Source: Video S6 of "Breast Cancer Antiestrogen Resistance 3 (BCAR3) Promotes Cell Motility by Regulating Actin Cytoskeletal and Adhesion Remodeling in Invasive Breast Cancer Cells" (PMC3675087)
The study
The authors change the level of BCAR3 in human breast cancer cell lines, by siRNA knockdown or overexpression, and examine membrane protrusion, the actin cytoskeleton, cell-matrix adhesions and Rho-family GTPase signalling.

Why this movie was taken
It is the knockdown half of a pair; Video S5 shows the control-siRNA cell. BT549 cells (invasive breast cancer line) were transfected with a BCAR3-specific siRNA, then with a plasmid encoding GFP-vinculin, a marker of adhesions, and plated on fibronectin for 4 hours. Imaging is TIRF with a 60× objective, which shows only fluorescence close to the coverslip. Single panel, greyscale, apparently inverted contrast: GFP-vinculin signal appears dark on a light background. The caption says 3 minutes; the methods say one image every 5 s, which does not fit easily with the roughly 176 distinct frames in the file, so the frame interval is uncertain. No clock or scale bar is visible in the frames supplied.

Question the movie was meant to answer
Where are vinculin-containing adhesions in a cell treated with BCAR3 siRNA, and does each gain, lose or keep its GFP-vinculin signal over time?

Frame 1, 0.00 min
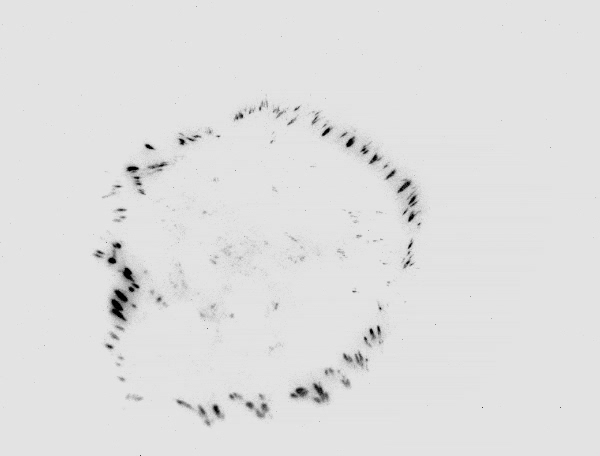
This BT549 cell grips fibronectin through integrins, whose cytoplasmic tails bind talin; when actomyosin pulls on talin it exposes sites that recruit vinculin, which strengthens the link to actin. Adhesions normally form behind an advancing edge, then either disassemble within minutes or mature under tension into larger plaques. BCAR3 binds the adhesion scaffold p130Cas and, in other work, promotes Cas–Src signalling, which can feed into Rac and adhesion turnover. The experiment asks whether adhesions still gain and lose vinculin when BCAR3 is reduced; GFP-vinculin reports its local amount at the basal membrane, not force directly.

After about 4 hours of spreading, the cell is anchored mainly around its rim: discrete vinculin plaques form a nearly complete ring, while the interior holds only faint, scattered patches. Many plaques are elongated and point roughly inward, as expected if actin bundles pull on them radially. The heaviest plaques cluster along one inward-notched stretch of the edge, probably where tension is concentrated, and neighbouring stretches carry small, weaker ones. No single front or rear stands out, so the cell looks spread without obvious polarity. One frame cannot show whether these plaques are stable or turning over, nor attribute the pattern to BCAR3 loss without the control cell.

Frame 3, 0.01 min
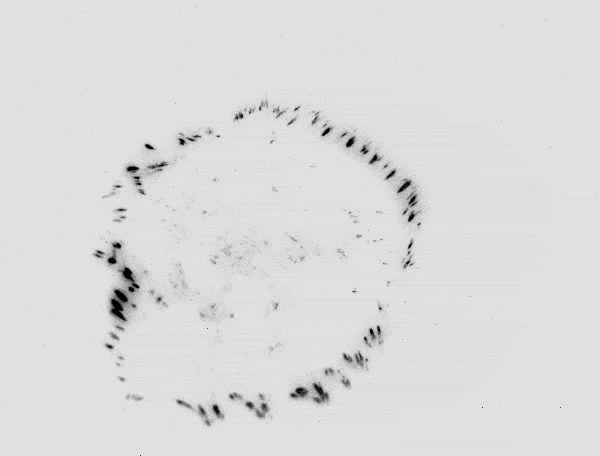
The cell's adhesions did not visibly change over this single frame step. Each rim plaque, from the heavy cluster at the inward notch to the small weak ones beside it, keeps its place, shape and vinculin signal, and so do the faint interior patches. The slight overall darkening also covers the cell-free area, so it does not mean that vinculin was recruited.

This is expected, because building or dismantling an adhesion generally takes minutes. Steady signal does not mean the molecules are fixed: in other cells, photobleaching shows individual vinculin molecules leaving and rejoining adhesions over seconds to minutes, and balanced exchange would look just like this. The interval is too short to tell stable plaques from slowly remodelling ones, or to reveal any effect of BCAR3 loss, but it does provide a baseline for judging later gains and losses.

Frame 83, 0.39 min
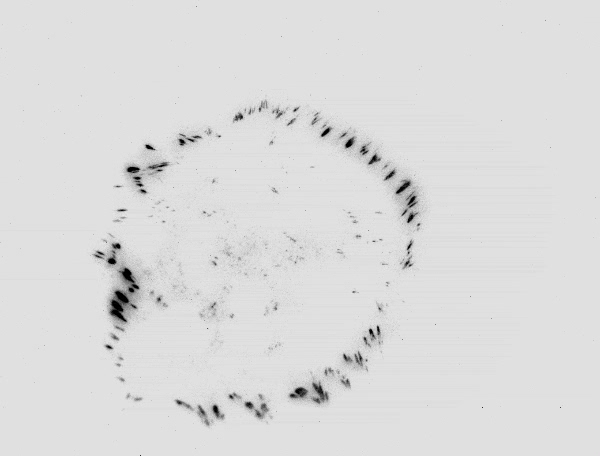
The cell remodels its smallest adhesions while the large ones keep their vinculin. Just inside the rim above the notch, a scatter of small vinculin spots gradually becomes distinct. Nearby at the edge, a thin, weak streak loses all its signal, mostly in the first half of the interval; the small plaque at its inner end loses about half, and the small plaques below it thin slightly. The heavy notch plaques and most others around the rim hold their signal, so this is not general bleaching or focus drift.

This fits size-dependent stability: small adhesions have few integrin–talin–actin links, so modest changes in tension or binding can make or break them, while large plaques are buffered. Large does not mean fixed, however: the row of plaques on the upper flank opposite the notch shifts together toward the cell centre by about a tenth of a plaque length, which could be slow sliding under actomyosin pull.

The new spots are probably young adhesions recruiting vinculin, though membrane settling closer to the coverslip could also reveal them. Near the large lower-rim cluster, faint streaks reach inward, perhaps vinculin spreading along actin bundles. The diffuse central haze only fluctuates. Without a certain frame interval or the control cell, the turnover rate cannot be tied to BCAR3 loss.

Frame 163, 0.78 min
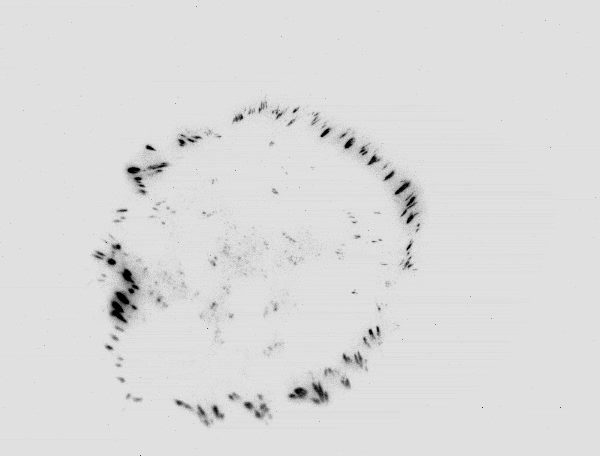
The cell founds its first new anchors outside the notch while its weakest edge adhesions dissolve. Just beyond the heavy notch plaques, where no signal stood before, a close pair of small vinculin spots appears around the middle of the interval, strengthens and keeps its place. A thin protrusion reaching fresh fibronectin would produce this, though the membrane is unlabelled. Above the notch, the small plaque left at the inner end of the vanished edge streak also disappears by mid-interval, so that site is fully released.

A short distance inside, the scattered small spots gain vinculin and sharpen while staying in place. Their fixed positions favour young adhesions bound to fibronectin over drifting vesicles, but closer membrane contact could still contribute. Farther inward from the notch, faint signal also becomes slightly clearer, through weak recruitment or the basal membrane settling into the TIRF field.

The heavy notch plaques keep their vinculin. Plaques on both upper flanks continue to shift slightly toward the cell centre, in opposite directions, which stage drift alone cannot explain and which suggests contractile pull. Vinculin exchange within the steady plaques remains unmeasured.

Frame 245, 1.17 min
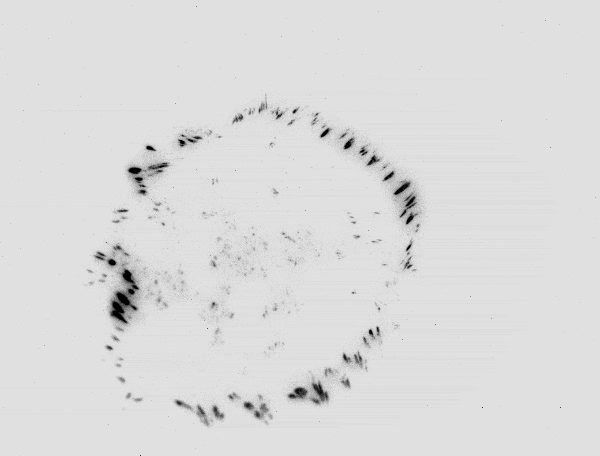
The cell now adds and removes adhesions side by side at the notch. Outside the heavy plaques, the first pair of young contacts gains more vinculin, and two further spots just beyond them, barely detectable at the start, become distinct by about the middle of the interval and then hold their places. This is what young adhesions would do if a thin protrusion were reaching new fibronectin there and integrin–talin links were recruiting vinculin; the membrane edge is unlabelled, so its advance is only inferred.

Over the same period, a compact plaque at the upper end of the cluster progressively loses more than a third of its vinculin, while its neighbours stay strong. This local loss argues against bleaching or defocus and suggests disassembly, perhaps after tension fell or talin–vinculin binding weakened. It also shows that loss is not confined to the faintest adhesions.

On the upper flank nearest the notch, the large plaques slide a little farther toward the cell centre without losing signal. Turnover therefore continues in this siRNA-treated cell, though most rim plaques persist.

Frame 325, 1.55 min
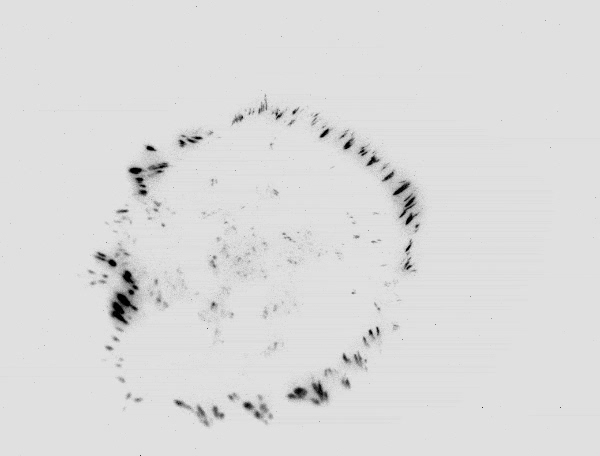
The cell carries its exchange of adhesions further along the stretch between the notch and the cluster above it. The fading plaque at the upper end of the notch cluster keeps losing vinculin until only a faint smear remains. The small edge plaques just above it also shrink and pale, step by step. Close by, the paired streaks at the outer tip of the notch gain signal and the small spots outside it persist in place, so some of these young contacts are probably being stabilised rather than dissolving at once.

Gain and loss only a short distance apart suggest local control, perhaps actin bundles shifting their pull from older anchors to newer ones, or local differences in integrin–talin binding; vinculin alone cannot show which. Very faint spots beside the waning edge plaques may be new contacts, but they are near the detection limit.

The heavy notch plaques and most of the remaining rim hold steady. Low BCAR3 therefore does not freeze every adhesion here, though whether it slows turnover requires the control cell.

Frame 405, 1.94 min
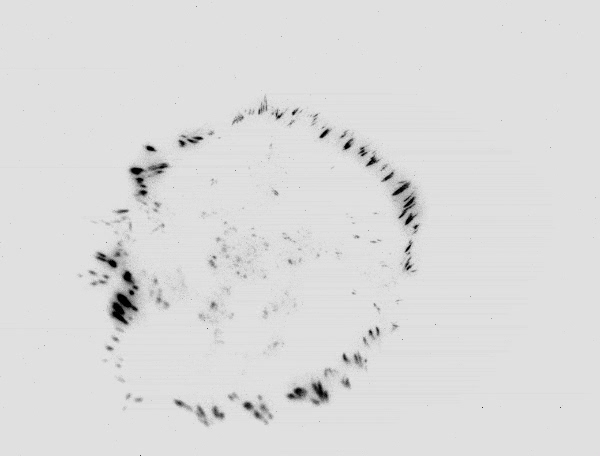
The cell keeps extending its foothold outside the notch. Beyond the earlier group of young contacts, a further small vinculin spot becomes visible around the middle of the interval and stays, while those behind it persist. This outward succession strengthens the inference of a thin protrusion laying down integrin contacts as it advances, although its membrane is still unlabelled. Beside the waning edge plaques above the notch, faint streaks now also reach outward, so the very faint spots noted there may be real new contacts.

Within the notch, load-bearing sites appear to be redistributed. The paired tip streaks and the plaque behind them gain vinculin and begin to merge, and a new spot forms between this plaque and the site of the dissolved upper plaque. Deeper in the cluster, one sizeable plaque and two compact ones begin to lose vinculin. Farther below, a small rim plaque loses about half. These mixed changes rule out simple bleaching.

On the flank opposite the notch, rim plaques have also weakened slowly, while a small contact just outside them has strengthened over the past minute. Beneath the cell body, one diffuse patch resolves into a compact spot, through recruitment or closer membrane contact. Remodelling is most vivid at the notch but not confined to it, so whole-cell polarity is not established.

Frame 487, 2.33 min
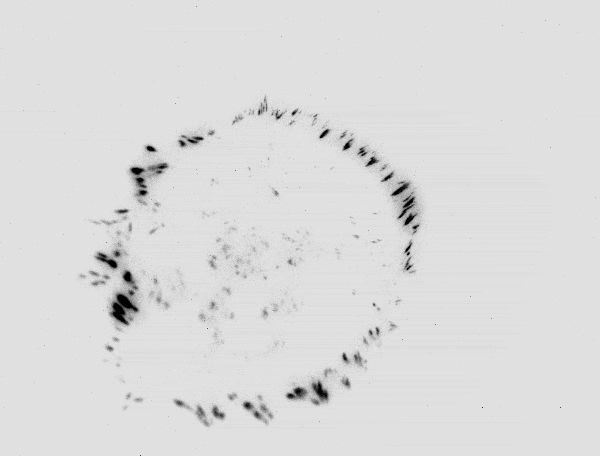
The cell is now reshaping its young adhesions more than founding new ones, while some older notch plaques come apart. Outside the notch, the small spots persist and some lengthen into short streaks pointing back toward the heavy plaques. Above them, the faint outward streaks join into a more continuous line. Just inside this edge, a loose group of spots gives way to one slim streak while neighbouring spots pale. Such elongation is expected when actomyosin pulls along actin bundles and talin–vinculin links accumulate along that axis, so some contacts are probably maturing while those outside the pulling path dissolve. Actin and force are not imaged, so this remains inference.

In the notch cluster, two compact plaques lose most of their strong signal and the sizeable plaque above them keeps shrinking, while the plaque at the tip grows by about half and the new spot beside it strengthens. Large or dense adhesions are therefore not all durable under BCAR3 siRNA: neighbours only a short distance apart take opposite paths.

Release continues below the notch, where the weak rim plaques fade further, and on the opposite flank, where plaques have now lost almost half their starting signal. Beneath the cell body, the compact spot noted earlier holds, so it may be a real contact, while another spot nearer the notch pales.

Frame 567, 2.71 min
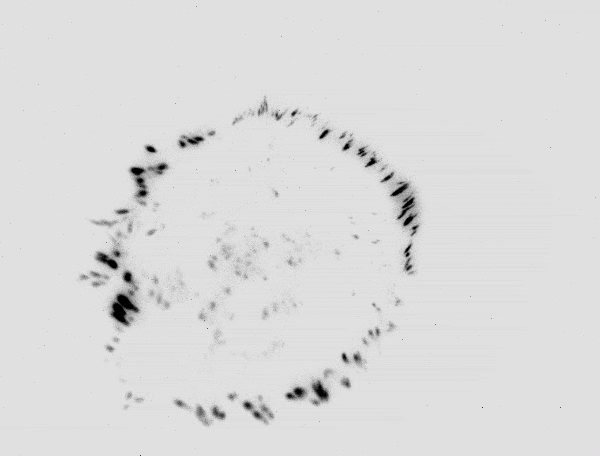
The cell is now consolidating young adhesions at its active edge and founding few new ones. Just above the notch, the outward-reaching line of contacts gradually gains vinculin and becomes a more continuous streak, especially toward its outer end, so these links are probably being reinforced along an actin bundle instead of dissolving. The small spots outside the notch keep their places, which supports attachment to fibronectin. The slim streak inside the edge shortens slightly into a more compact mark, perhaps because its inner end is being released.

Near the upper end of the notch cluster, the distinct spot is the newer adhesion that arose beside the dissolved plaque, and it holds most of its vinculin; the site of the old plaque itself stays nearly empty. This is replacement at a neighbouring site, not an incomplete disassembly. The two compact plaques deeper in the cluster fade to weak remnants, and farther below the notch the weakest rim spots fade almost to background.

The three heaviest notch plaques persist. The last frame is softer overall, so the blunter outlines of other rim and interior adhesions should not be read as remodelling. Selective turnover thus continues under BCAR3 siRNA, with no clear whole-cell displacement.

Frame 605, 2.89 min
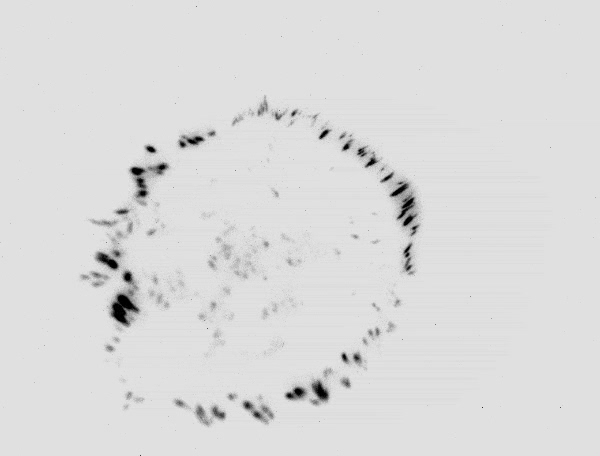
The cell adds no clear gain or loss of adhesions over this short closing interval. The young contacts outside the notch and the outward streak above them keep their positions and vinculin signal, which is consistent with the consolidation inferred earlier. The newer spot beside the site of the dissolved upper plaque also survives, as a replacement anchor would. The faint patches beneath the cell body only flicker and blur, as weak contacts or a basal membrane moving slightly within the TIRF field would, and soft focus limits finer judgement.

Across the movie so far, the largest plaques of the upper rim and the three heaviest at the notch kept most of their vinculin. Small adhesions around the notch exchanged fastest, but some sizeable notch plaques and many on the opposite flank also weakened. This BCAR3 siRNA-treated cell therefore still remodels, while its upper flanks draw slightly inward without translocation of the whole cell. The persistent plaques could reflect reduced Cas–Src-driven turnover, or simply mature adhesions under steady tension; only comparison with control cells can separate these.

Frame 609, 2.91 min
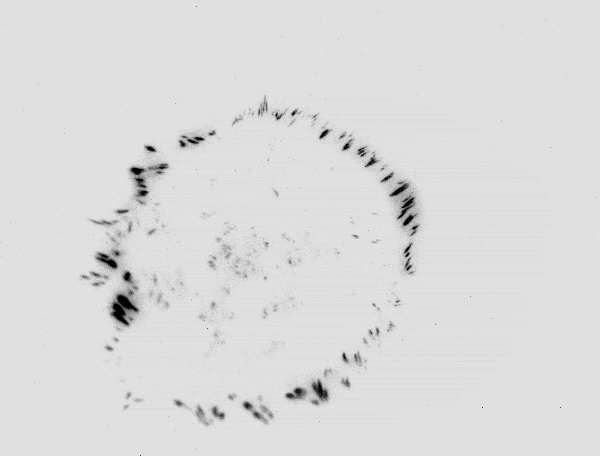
The cell's adhesions did not visibly gain, lose or move over this single step. Plaques all around the rim sharpen at once while keeping their places, which is a return of focus and not vinculin recruitment; it confirms that their blunter outlines just before were optical.

The sharper view does show how the anchorage is built. Several plaques along the lower rim that looked like single blobs resolve into two or more slim, nearly parallel streaks, and the heavy notch plaques show similar subdivisions. Each streak probably sits at the end of its own actin bundle, so a large plaque may be several neighbouring adhesions under a shared direction of pull, though actin is not imaged. Beneath the cell body, the patches remain weak and speckled.

The outward streak above the notch and the young contacts outside it also persist in focus, which supports their being real vinculin-containing adhesions. The conclusion of local turnover among mostly persistent plaques stands, still without a control comparison.

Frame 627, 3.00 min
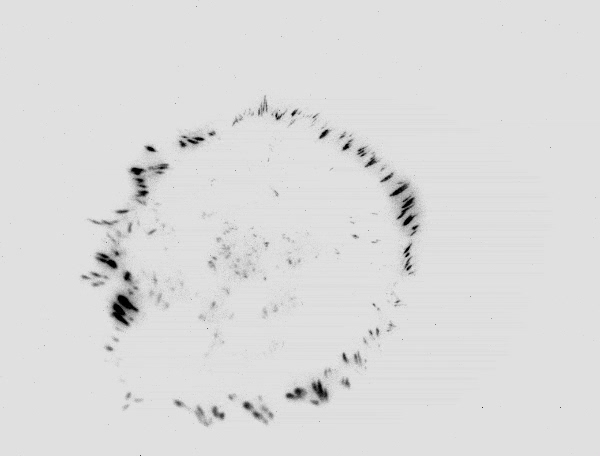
The cell's adhesions show little gain, loss or shift beyond flicker over this closing stretch. With focus now steady, the heaviest notch plaques, the slim parallel streaks along the lower rim and the young contacts outside the notch keep their places and vinculin signal, so recruitment and loss are roughly balanced in each. The exception is the shrinking plaque in the upper part of the notch cluster, which still loses a little. The outward streak above the notch holds without lengthening, which suggests that any protrusion there has paused, though its membrane is unlabelled. Beneath the cell body, the weak speckles only waver, as sparse vinculin or small changes in membrane height would make them do.

The movie therefore ends with its largest plaques in place, adhesions exchanged around the notch, and weakened plaques below it and on the opposite flank. The upper flanks have drawn slightly inward, but the cell has not travelled. Whether low BCAR3 slows turnover, for instance through weaker Cas–Src signalling, still depends on the control cell.

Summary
The cell anchors to fibronectin through integrin–talin links, which vinculin reinforces where actomyosin pulls. At 0.00 min, vinculin plaques line most of the rim, with faint patches beneath the cell body. By 0.39 min, a thin edge streak above the notch has lost its signal, and small spots sharpen inside the rim. From about 0.5 to 1.9 min, young contacts appear in outward succession outside the notch, probably under a thin protrusion, while a compact plaque at the notch's upper end dissolves by about 1.4 min. A separate spot forms beside its site from about 1.7 min. From about 1.2 min one sizeable notch plaque shrinks, and from about 1.6 to 2.3 min two compact ones largely disperse, while the tip plaque grows. By 2.71 min, outward contacts above the notch have joined into a streak, and small plaques below it have nearly vanished. Most adhesions then hold to 3.00 min.

Throughout, plaques on the upper flanks creep toward the cell centre, and those on the lower flank opposite the notch slowly lose about half or more of their signal. Times follow the labels, and the true interval is uncertain.

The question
Vinculin adhesions lie mainly in a rim ring, heaviest at the notch, with weak patches beneath the cell body. Of 71 tracked sites, 30 end within 30% of their starting signal, 8 gain more than that, 28 lose 30–70% and 5 lose more; the densest plaques are clipped to full black, which hides changes in their cores. The largest upper-rim plaques and the three heaviest at the notch mostly keep their signal. Contacts outside and just above the notch and at its tip gain it. The edge streak, upper notch plaque, two compact notch plaques and small rim plaques below lose most or all; the opposite lower flank weakens.

The control cell (Video S5) differs in form: broad lobes carry many adhesions well inside the edge, and new plaques line up behind those edges while older inner ones fade. With the same measure, 17–30% of its final adhesions are new, against 11–14% here; the fraction lost is similar at low detection thresholds and higher in the control at strict ones. This fits less adhesion formation with low BCAR3, as expected if BCAR3 supports Cas phosphorylation [PMC8266394] and Cas signalling raises assembly and disassembly rates [PMC2956669]. One cell each, with different shape and display, cannot establish cause.

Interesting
1. Upper-rim plaques slide inward from both sides (0.00 to 3.00 min). One large plaque's outer end retreats by about a third of its starting length and its inner end advances by about half, so it moves and lengthens. Opposing directions exclude simple stage drift; the lower rim shows no matching inward movement. In other cells, induced centripetal sliding depends on Rho-driven contractility [PMC11217342]. Confidence in the shift is high, in the cause moderate. Track plaques with traction microscopy and myosin inhibition.

2. Some contacts strengthen beside plaques that fade: the tip plaque grows while its neighbour shrinks, and a new spot arises beside a dissolved one (1.5 to 2.7 min). Load may pass between anchors, or the changes may be independent. The changes are clear, but load transfer is speculative. Image vinculin with actin and a tension sensor, then laser-cut single bundles.

3. Small contacts also appear outside the lower flank opposite the notch: one builds from about 0.8 min, peaks near 1.9 min and wanes, and another grows from about 1.5 min to the end, while inner plaques there weaken. The cell may probe several directions without choosing a front. Confidence is moderate. Add a membrane marker and Rac sensor, and compare many control, knockdown and BCAR3-rescued cells over longer movies.

